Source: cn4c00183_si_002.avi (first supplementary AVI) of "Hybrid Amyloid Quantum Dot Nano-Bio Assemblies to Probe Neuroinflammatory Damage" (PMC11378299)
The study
The authors coat quantum dots with micelles carrying the Aβ(1–16) peptide, to mimic spherical amyloid-beta oligomers (ABQDs), and test how rat hippocampal neurons and astrocytes and a mouse microglial line respond. Micelle-coated dots without the peptide (PEGQDs) serve as a control.

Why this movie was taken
It is the vehicle control of the calcium experiment. Primary mixed rat hippocampal neurons and astrocytes, 18–21 days in vitro, were primed for 10 min with diluted nanopure water in culture medium, with no quantum dots, then given 30 mM KCl to induce a calcium transient. Green is Fluo-4 AM, a dye that brightens when intracellular calcium rises. Single panel, inverted microscope, 100 ms exposures every 20 s over 12 min; a clock in seconds is printed top left. The clock time of KCl addition is not stated. No scale bar is visible.

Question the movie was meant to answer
How does the calcium signal in vehicle-primed cultures change over time with KCl, and where in the field?

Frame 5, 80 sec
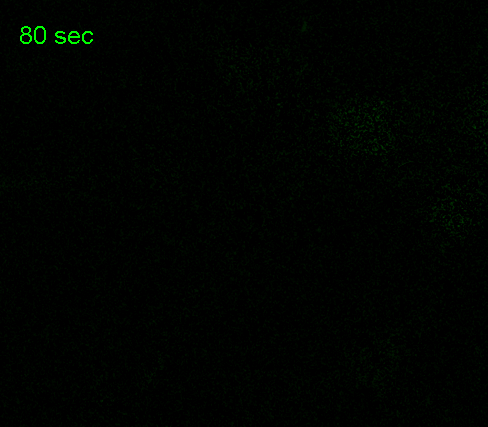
The culture is a mixed network of hippocampal neurons and astrocytes, old enough at about three weeks for neurons to have synapses and mature calcium channels. At rest, pumps and exchangers hold cytosolic calcium near 100 nM, about ten-thousandfold below the medium, so Fluo-4 is largely unbound and dim. KCl will test that gradient: 30 mM external potassium shifts the potassium equilibrium potential and depolarises the cells. In neurons this opens voltage-gated calcium channels, and released glutamate can add entry through NMDA receptors. Astrocytes depolarise too but would probably respond more through transmitter receptors and internal stores. As the vehicle control, this culture shows the response without quantum dots or peptide.

Up to 80 s no cell raises its calcium abruptly. A few soft patches over cell bodies, and faint lines along some processes, are visible at 0 s and fade by 80 s. About three-quarters of the field reads as exactly zero, so these frames are probably differences from an averaged baseline. The dimness would then mean little change in calcium, not a low absolute level, and the fading patches could be slight focus or position drift as easily as falling calcium. Neurons cannot be told from astrocytes, and nothing yet suggests that KCl has acted.

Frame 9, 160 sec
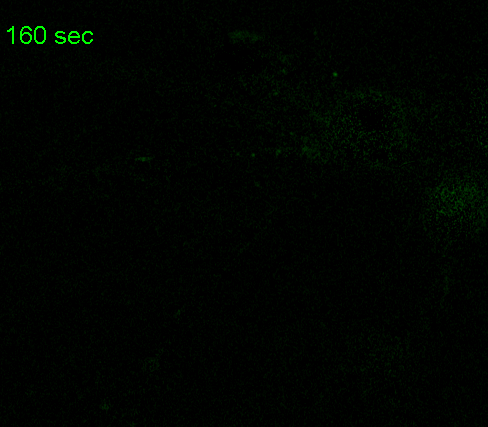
The culture still shows no abrupt, shared calcium rise of the kind KCl should produce. Depolarisation opens voltage-gated channels within milliseconds, so many neurons should brighten within one 20 s step. Instead, the cell at the right edge gains Fluo-4 signal gradually until about 140 s and then nearly levels off.

Slow drift explains this better than calcium. In the upper-right cell the centre, which was its brightest part at 0 s, fades while a ring appears around it. A third soma, farther left, likewise loses its centre and gains an upper rim, and the right-edge patch moves upward from where it first lay. Several cells shifting their signal the same way, while the field between them hardly changes, is what a small change in focus, position or perhaps cell volume would leave against a fixed baseline. The dark centre is therefore the cell's earlier bright spot cancelled out, and does not mark a nucleus or a vacuole. A small calcium rise in the right-edge cell cannot be excluded. The bright spots appearing along thin processes could be varicosities or dye trapped in organelles, and do not by themselves indicate injury.

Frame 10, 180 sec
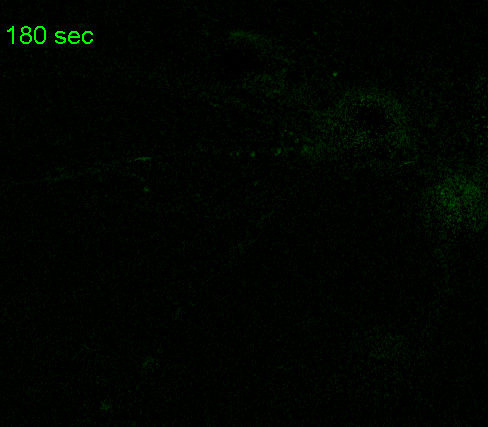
The culture is still waiting for KCl: a few cells brighten slightly within this 20 s step, but the network does not. The ring-shaped cell, its right-edge neighbour and the lower-right soma each gain a little Fluo-4 signal, and a thin process to the left can be followed toward the beaded stretch beside the ring cell. The signal between cells and over most neurites barely changes, whereas a depolarisation strong enough to open voltage-gated channels should reach somata and neurites together.

The gains continue the slow drift of the last two minutes, in the same cells and on the same sides, so focus or slight movement against the baseline remains the likeliest cause. The step is somewhat larger than earlier ones, so modest spontaneous activity, or the first trace of potassium, could contribute. The ring cell's centre stays dark where that cell was brightest at 0 s, so it reports displaced signal and not a dye-poor compartment.

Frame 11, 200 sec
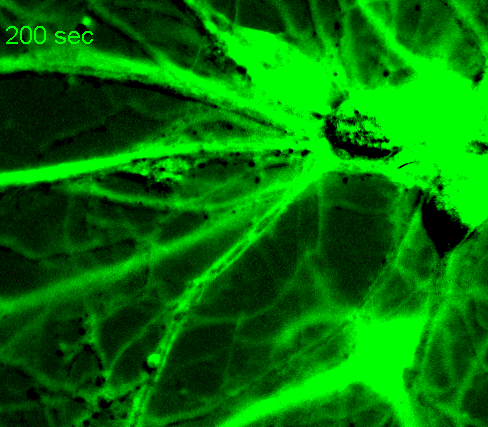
The culture goes from near-quiet to a network-wide calcium rise within one 20 s step, the response expected from KCl depolarisation. External potassium probably depolarised the neurons together, opening voltage-gated calcium channels in cell bodies and neurites, with released glutamate recruiting NMDA receptors. In other cultured neurons L-type, N- and P/Q-type channels and NMDA receptors all contribute to the rise under high potassium (PMC7711227). Fluo-4 signal floods the upper-right cluster, the lower-right soma with its thick tapering processes (probably a neuron), long neurite bundles and a fine mesh. The sampling cannot show where the rise began, and clipped somata hide its peak. Astrocytes may contribute to the haze between processes, but cannot be separated from out-of-focus neurites.

Sharp black patches lie where the ring cell and its right-edge neighbour sat before the jump, and dark spots lie near the former beads. They support a subtracted baseline and a slight shift of the cells, so they need not be calcium-poor.

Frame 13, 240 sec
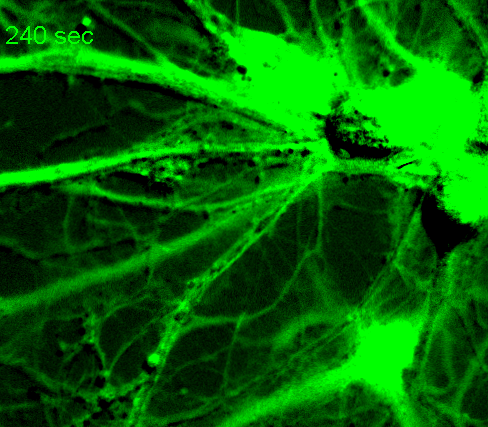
Calcium passes its peak between 220 and 240 s, when clearance first overtakes entry across most of the network. From 200 to 220 s most cells still hold or gain Fluo-4 signal; by 240 s nearly all parts that are not clipped have lost about a fifth of it. If KCl remains in the bath, L-type channels, which inactivate slowly, can keep admitting calcium while pumps, exchangers and mitochondria remove it, which fits a gradual fall.

Cells differ in timing. The lower-right soma leads: its thick process already loses signal by 220 s and its saturated area shrinks at both steps. A process has more membrane per volume than a soma, so extrusion should lower its calcium sooner. The upper soma and the broad band of processes running left beneath it instead gain at 220 s and only then begin to fall, so entry there probably outlasts that in the lower-right cell. The right-edge cluster and the bridge beneath the dark patch also fall mainly after 220 s.

Clipping hides any change inside the somata. Fine neurites sharpen slightly at 240 s, so refocusing may add to the loss of haze, but a fall this widespread is mainly calcium. Neurites remain continuous, with no clear new beading.

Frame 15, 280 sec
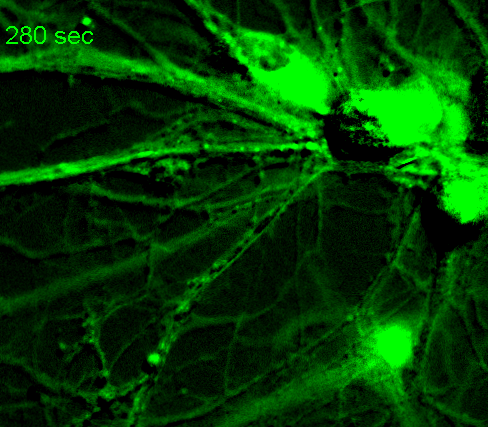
The network is now in broad recovery: calcium removal exceeds entry almost everywhere, and unclipped areas keep only about 40% of the Fluo-4 excess they had at 220 s. The upper soma and the broad band of processes beneath it, which peaked later than the lower-right cell, now fall with the rest. Plasma-membrane pumps, sodium-calcium exchange and uptake into the ER and mitochondria are probably clearing calcium as voltage-gated channels inactivate. This could happen even with KCl still present, so the decline does not show that the cells have repolarised.

Neurites dim progressively through 260 and 280 s while staying sharp and continuous, so defocus is an unlikely cause. Somata recover from their margins: the lower-right cell keeps only a rounded saturated core, and the right-edge cluster begins to separate into distinct bodies. Thin margins should clear faster, but thicker cytoplasm or a dye-filled nucleus could also keep the cores bright. A dimmer, ring-like region emerges within the upper soma, perhaps an organelle or nucleus. Black patches deepen as surrounding signal falls, supporting baseline subtraction.

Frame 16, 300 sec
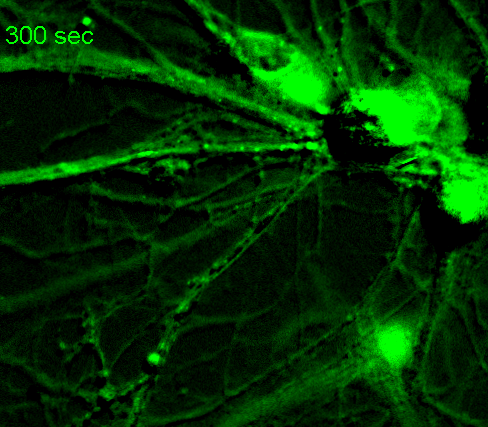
Calcium removal continues to outpace entry across the network, and the large somata now show it clearly. The lower-right soma, the earliest to recover, keeps only a small bright centre, and fine neurites fade further without fragmenting, to about a third of their signal at 220 s. The straight thick process running left from the black patch loses only about a tenth of its signal in this step, half the loss typical of the field, so its calcium is probably clearing more slowly. The broader band above it dims like the rest.

Recovery does not simply move inward from thin margins, as I suggested at 280 s. The right-edge cluster dims mainly on its right side, exposing a rounded body whose rim outshines its interior, and an outermost body beyond it. The upper soma's ring becomes clearer as the bright area beside it shrinks. The dimmer interiors could be nuclei, or places where a bright baseline was subtracted.

The lowest right-edge cell stays largely saturated. It and several small spots have dark partners toward the lower left, suggesting a slight shift since baseline. Their persistent brightness may therefore be partly displacement rather than retained calcium.

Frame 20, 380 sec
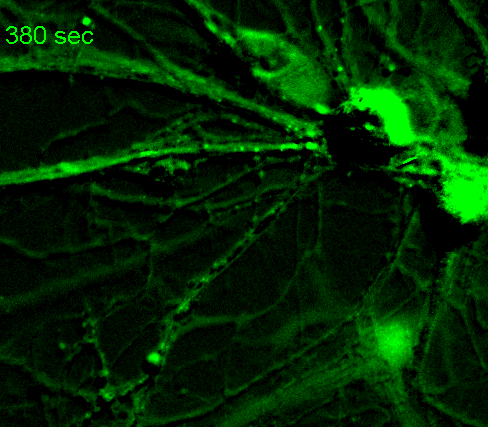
The network finishes the fast part of its recovery by about 340 s and holds roughly a quarter of its 220 s signal, still above baseline, though not every cell stops there. The upper soma loses most of its excess by 340 s but goes on falling, by about a fifth more, to 380 s, and the rounded body in the right-edge cluster loses roughly a third more. The lower-right soma does the opposite: it leaves saturation by 320 s, bottoms out near 340 s and then edges up slightly. Rapid clearance is probably giving way to a near-balance in most of the culture, with pumps and exchangers offsetting residual L-type entry and calcium leaking back from mitochondria. Slight focus drift could account for changes as small as the lower-right soma's.

The cluster's remaining crescent keeps a nearly fixed shape against its black partner, so I would extend the displacement explanation to it: much of that brightness is probably not retained calcium. The lowest right-edge cell regains some saturated area after 320 s, so displacement alone may not explain it. The straight left-running process stays bright, and neurites remain largely continuous, without obvious new beading.

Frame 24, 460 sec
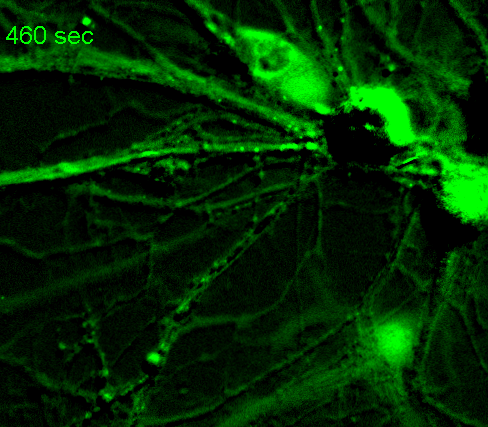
Two cells raise their calcium again, at different times, while most of the network stays near its plateau. The outermost body of the right-edge cluster goes first: its Fluo-4 signal nearly doubles between 380 and 420 s and is most of the way back by 460 s. The upper soma starts at about 420 s and climbs through 440 and 460 s, in the body first and then strongly around the ring. The straight left-running process brightens only slightly, toward its far end, and the rounded body between crescent and outer cell dims a little, so a fresh network-wide depolarisation or a general focus shift is unlikely. The lower-right soma gains slightly.

A brief rise in one cell and a slow climb in another suggest that entry, or release from stores, again exceeds clearance in each separately. Receptor-driven ER release could do this and would suit astrocytes, but the cells' types are unresolved. Renewed firing is less likely if potassium remains high, since 10 mM or more silenced spiking in cultured cortical neurons (PMC7711227). Without quantum dots, such late rises belong to the control's own variability.

The crescent stays fixed, consistent with displacement, and neurites show no obvious new beading.

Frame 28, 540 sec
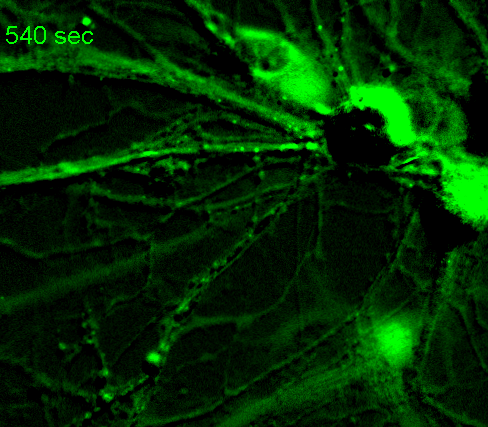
The upper soma's second calcium rise peaks at about 480-500 s and then begins to reverse. Its body gains further Fluo-4 signal until then, clipping in part, and eases by several percent by 540 s; the ring region peaks at 480 s and loses about a third. Entry or store release has therefore slipped below clearance again, and the turn makes runaway overload or failing extrusion less likely. Waning store release or store-operated entry would fit; the 20 s sampling would blur anything faster.

The outermost body of the right-edge cluster, back near its low level at 460-500 s, starts another rise by 520 s and is clearly brighter at 540 s. A repeat in the same cell, with its outline unchanged, looks like a slow calcium oscillation and not displacement. It climbs as the upper soma falls, so the two do not share one driving signal in phase.

The lower-right soma and the straight left-running process stay near their plateaus. Neurites remain largely continuous, and any further fading is too small to separate from focus. Most of this vehicle culture thus remains above its subtracted baseline.

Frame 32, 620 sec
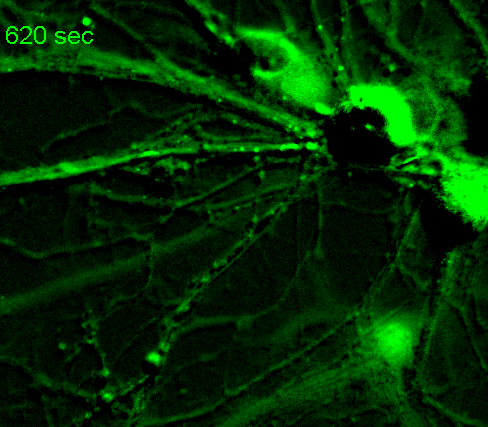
The upper soma's second calcium rise keeps subsiding, slowly, and by about 580 s its body settles into a level well above where it began. Its Fluo-4 signal falls only a little further from 540 to 580 s and then hardly changes to 620 s. That partial reversal still argues against failing extrusion and suggests a drive that has waned without stopping, such as store-operated entry.

The outermost body of the right-edge cluster completes its second transient: it peaks at about 560 s, some 140 s after its first peak, and is falling by 600-620 s. Slow cycles of ER release and refilling could produce that spacing, as could repeated transmitter input from neighbours. The rounded body between it and the crescent brightens gradually by roughly half, so calcium there may also be creeping up, although light from its neighbours could contribute.

The upper soma's ring loses its left edge almost to black, while its upper-right rim brightens slightly. Opposite changes on two sides suggest slight displacement or focus drift there; the body is the better evidence for calcium. The lower-right soma dims at most slightly, the straight left-running process holds, and neurites remain largely continuous, with no clear new beading.

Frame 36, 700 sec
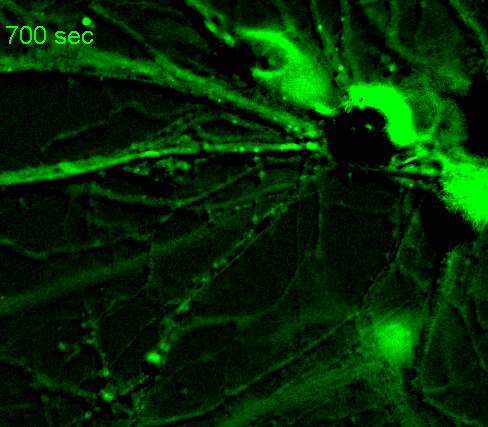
Most of the network is now steady, with calcium entry and clearance nearly matched about 500 s after the jump. The upper soma's decline has stalled: its body holds roughly the same Fluo-4 signal from 620 to 700 s, so it stays partway down from its second rise. Residual channel or store-operated entry could hold it there.

The outermost body of the right-edge cluster is the exception. It falls back to its low level by 660 s, completing its second transient, and begins to climb again by 700 s. A third start in the same cell strengthens the reading of a slow oscillation. The rounded body beside the crescent keeps the level it reached by 620 s.

The ring in the upper soma, already open on its left, changes little apart from a slight brightening of its upper-right rim, which drift could cause. The lower-right soma dims slightly, while fine neurites and the straight left-running process hold. Bleaching would lower signal, so it cannot explain their excess over the subtracted baseline; persistent potassium in the bath probably could, though focus drift may contribute. Neurites remain continuous, without obvious new beading, so this vehicle culture shows incomplete recovery but no visible structural breakdown.

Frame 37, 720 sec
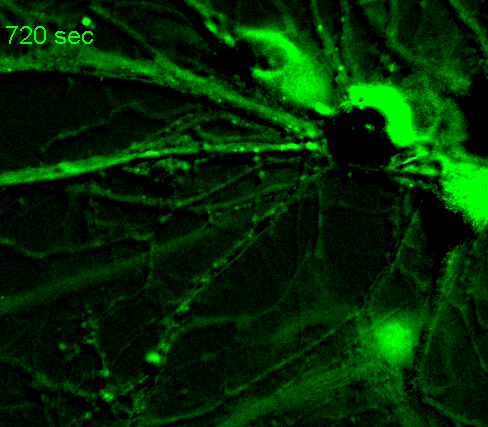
Most of the network holds its late, near-steady state to the end of the movie at 720 s, with calcium entry and clearance still roughly matched. The outermost body of the right-edge cluster continues the climb it began after 660 s. The lower-right soma's core gains a little Fluo-4 signal while the upper soma's body dims slightly; both are small single steps that slight focus drift explains as well as calcium does. The straight left-running process and most neurites hold, without obvious new beading.

Over the whole movie, this vehicle culture shows an abrupt, shared rise at 200 s, probably through voltage-gated channels, then fast clearance from about 240 to 340 s and a lasting elevation, at roughly a quarter to a third of the 220 s signal, above the subtracted baseline. Recovery differs between cells. Two clearly rise again: the upper soma once, peaking at 480-500 s, and the outer cluster cell twice, peaking near 420 and 560 s, with a third rise starting. Residual potassium could sustain the elevation, but drift and subtraction prevent measuring it here. The fixed crescent remains poor evidence for retained calcium, and the right-edge cell is too clipped to read.

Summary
Resting neurons and astrocytes pump calcium out and into stores, keeping it low in the cytosol. High potassium depolarises them. In neurons this opens voltage-gated calcium channels, and released glutamate can add NMDA-receptor entry. Astrocytes probably contribute through receptors and stores, but could not be identified here.

Until 180 s the culture showed no shared rise; the faint changes in a few somata look like slow drift against a subtracted baseline. By 200 s calcium had risen in somata, thick processes and fine neurites together, as expected from KCl. The lower-right cell's process began to clear by 220 s, most of the network by 240 s, and the fast phase ended near 340 s. Signal then stayed above baseline, probably because residual depolarisation kept some entry going. Two cells rose again on their own: the outermost cell of the right-edge cluster, peaking near 420 and 560 s and climbing once more at the end, and the upper soma, which began at about 420 s, peaked at 480-500 s and settled partway down. Neurites remained largely continuous, without obvious new beading.

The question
The movie answers this well for timing. Vehicle-primed cells are quiet at 80 s, rise together between 180 and 200 s, and in unclipped areas fall to about 80% of the 220 s signal at 240 s, 40% at 280 s and just over a quarter at 340 s. They hold near that level through 540 and 720 s. The rise spans the field, strongest in the upper-right somata, the lower-right soma and the thick processes. The vehicle, PEGQD and ABQD movies (assigned by caption order) all jump at 200 s, so KCl was probably added just after the 180 s frame and the response took less than 20 s. The movie does not show where the rise began, because sampling is too slow, or its true peak, because somata saturate. Drift and displacement against the subtracted baseline confound late levels, especially in the fixed crescent. One clipped field per condition cannot establish a treatment effect.

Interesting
1. The upper soma raises calcium a second time and partly reverses it. I am confident of the rise, but not of its cause. Store release or store-operated entry fits; renewed firing is less likely if potassium remains high, because 10 mM or more silenced cultured cortical neurons (PMC7711227). One soma in the ABQD movie also climbs late, so late rises need not reflect treatment. Faster imaging with L-type and store-operated channel blockers, then cell-type staining, would separate these.

2. The outer cluster cell seems to oscillate, with peaks about 140 s apart, out of step with the upper soma. The signal change is clear and its outline stays put, but two peaks do not establish a rhythm. Astrocytic or neuronal store cycling could do this. A longer recording with an astrocyte marker and blockade of glutamate receptors or store release would test it.

3. The lower-right cell's thick process clears early, while the straight left-running process stays more elevated to 720 s. They may differ in calcium buffering, extrusion or channel density, or one may be a bundle; displacement may inflate the difference. Ratiometric, drift-corrected imaging with axon, dendrite and astrocyte markers would test this.

4. The lower-right soma keeps a rounded bright core after its process dims. Nuclear calcium could outlast cytosolic calcium, but in hippocampal neurons released calcium crossed the nuclear envelope freely and the two decayed alike (PMC1950097), so thicker cytoplasm or more dye is at least as likely. Confocal imaging with a nuclear calcium sensor would decide.

